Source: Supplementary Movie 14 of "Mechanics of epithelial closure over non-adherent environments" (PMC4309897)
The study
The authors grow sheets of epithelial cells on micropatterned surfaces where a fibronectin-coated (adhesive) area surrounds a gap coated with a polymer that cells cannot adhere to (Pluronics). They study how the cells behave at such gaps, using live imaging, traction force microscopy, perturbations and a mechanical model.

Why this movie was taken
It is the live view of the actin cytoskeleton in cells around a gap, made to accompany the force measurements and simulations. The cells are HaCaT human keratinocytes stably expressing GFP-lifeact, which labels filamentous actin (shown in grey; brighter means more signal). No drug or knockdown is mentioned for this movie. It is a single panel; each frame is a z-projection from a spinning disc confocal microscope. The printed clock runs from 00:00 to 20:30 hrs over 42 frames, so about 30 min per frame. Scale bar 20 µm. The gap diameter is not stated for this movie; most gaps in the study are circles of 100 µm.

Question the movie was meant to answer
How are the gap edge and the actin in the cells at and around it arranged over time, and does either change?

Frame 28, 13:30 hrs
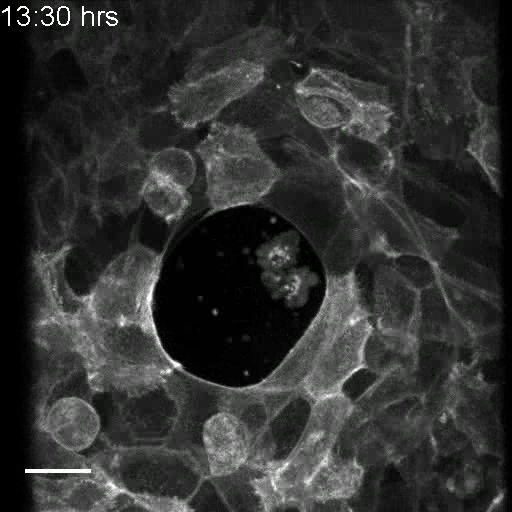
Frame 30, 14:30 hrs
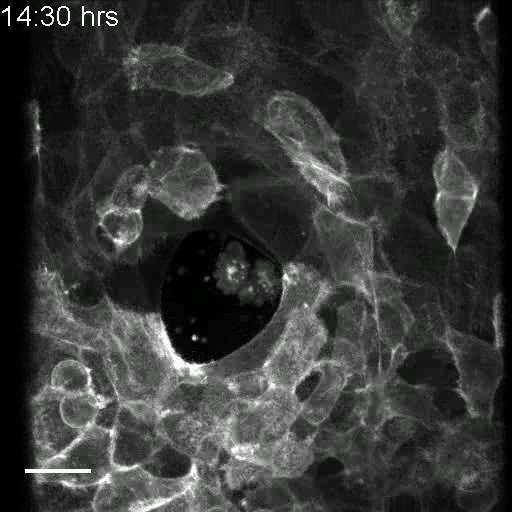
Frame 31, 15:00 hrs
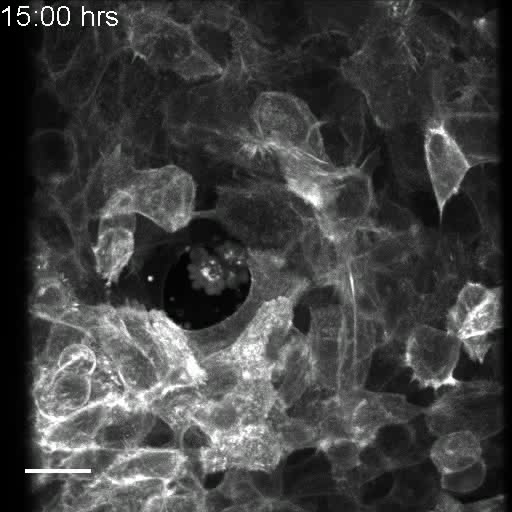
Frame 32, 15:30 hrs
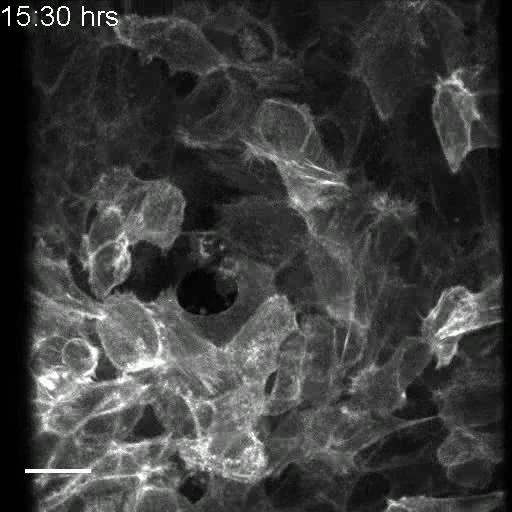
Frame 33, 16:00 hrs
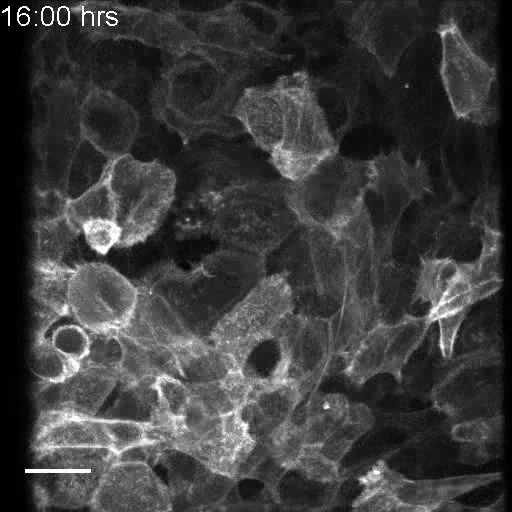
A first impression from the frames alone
Final edge speed rises and then stays nearly constant instead of increasing steeply as the gap shrinks. Using the diameters in the notes, the mean diameter falls from about 54 to 38 µm in the hour to 14:30, then to about 27, 16 and at most 3 µm at 30 min steps. After 14:30 each step removes roughly 11-13 µm, although the radius drops several-fold. A cable of constant tension against simple viscous drag would be expected to move much faster at small radius. The behaviour looks more like a switch into a fast state with near-constant edge speed, such as crawling, pushing from behind, or tension or drag that scales with size.

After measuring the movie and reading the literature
Gap closes faster late; speed law unresolved
The hole in the skin-cell sheet closes faster in its last two and a half hours, but with only five pictures half an hour apart one cannot tell an edge that keeps a steady speed from one that speeds up as the hole gets smaller.

What cannot be decided comes first. The law linking edge speed to gap size needs denser sampling than five frames of one gap, and its cause needs a late perturbation. Neither exists for this movie.

What is seen: the hole shrinks from about 53 to 46, 38, 26.5 and 16 µm between 13:30 and 15:30, and no black hole remains at 16:00. The first reader's diameters are right. Losses per half hour are 6.8, 8.2, 11.5, 10.6 and at least 13-16 µm, the last censored by closure between frames.

The two simple laws split the evidence. A single constant speed from 13:30 fits the diameters but closes at 16.41 h, later than seen; closing by 16:00 raises its chi2 to 28, against 3.9 for speed proportional to 1/radius. Yet 1/radius expects a fourth step near 14 µm, and 10.6 was measured; so flat an ending has about 9% probability with 1.5 µm error, 2-21% for other errors. Constant speed after 14:30 only, the reader's actual claim, is not excluded. It rests on two full steps.

Other gaps do not settle it in 4 of 4 movies. Speeds fluctuate, with pauses and re-openings in Movies 1, 8 and 9. My first reading, that these gaps snap shut and half-hour frames hide it, failed its tests: Movie 1 resampled at 30 min still accelerates, and magnified last frames show small gaps losing 4-11 µm per frame, ending in a bright slit that may be open or closed. Movie 11 leans towards steady speed, with a faint edge.

The reader's inference of a switch to crawling or pushing is untested. The premise is also too strong: in a suspended viscous sheet a constant cable tension gives a speed independent of radius (derivation). PMC4510701, which I opened, reports speed below the linear curvature law at high curvature and assigns it to viscous drag. Crawling is unlikely on a non-adherent surface with a smooth margin, and the paper reports reopening under blebbistatin and closure without proliferation.

The source paper already shows slow then fast closure in Figs 2a, 5f and 7 and prefers tension that grows with curvature. It does not plot speed against radius. Fig. 7f, possibly this gap, has its largest step last, against a plateau. What is left as new is only whether the known flattening extends to non-adherent HaCaT gaps. I judge this a modest, unresolved lead.

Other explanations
(1) Switch to crawling or pushing from behind, about 5%. For: crawling speed is nearly independent of curvature (PMC4510701). Against: non-adherent surface; smooth round margin without lamellipodia seen; the paper reports that blebbistatin reopens gaps and that gaps close with proliferation blocked. Not tested late in closure. (2) Thirty-minute sampling hides a final snap: my first explanation, now withdrawn as main cause. The test came out against it: Movie 1 resampled at 30 min still shows rising steps (0.2, 4.4, 17.6 µm), and magnified last frames show an extra small-gap frame in Movies 8 and 9 that I had counted as closed. Fig. 2a traces do end near-vertically, but from which frame a gap was scored zero is not stated. (3) Wrong diameters from dim cells or debris, about 5%: thresholds and eye readings differ by several µm at frames 29-31, none separates the laws. (4) Tension rising with curvature (source model): predicts an even steeper rise than 1/radius under simple drag; the slower fourth step speaks against it in this gap, but the model also has viscoelastic tissue and was not simulated here.

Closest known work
PMC4510701 'Gap geometry dictates epithelial closure efficiency' (opened): speed against edge curvature in MDCK; speed below the linear curvature law at high curvature, attributed to tissue viscous drag; crawling nearly independent of curvature; near-linear area decrease. Differs: MDCK, adhesive gaps. PMC4309897 (source, opened): same gaps and acceleration, no speed-radius plot. Left as new: only whether the same flattening occurs in non-adherent HaCaT gaps, which this movie does not establish. PMC13016479 and PMC6181425: abstracts only, not opened.

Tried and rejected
Withdrawn: my earlier statement that Movies 1, 8 and 9 snap shut; magnified frames do not bear it out. The tracker's 11.7 µm step in Movie 1 is 8.5 µm by halo mid-line. The simulation in a check used a wrong closure window and is replaced by a check. Other measurements against a rising speed: Movie 9 frames 46-60 slowed while shrinking (exponent +1.38), then reopened; Movie 11 frames 48-63 gave -0.35. Towards rising: Movie 1 frames 79-83 -2.04, Movie 9 frames 63-68 -2.06, Movie 8 frames 37-42 -0.83 (short runs, closing steps only, and Movies 1, 8, 9 pause or reopen). Failed: threshold masks lose area to debris, RANSAC returned nothing, gradient masks, radial tracker after closure, in Movie 11 frames 64-65, and in Movie 8 frames 43-44 and 57-59. Missing: minute-scale imaging, speeds for the adhesive Movie 2, myosin block late in closure; the last cannot be done here.

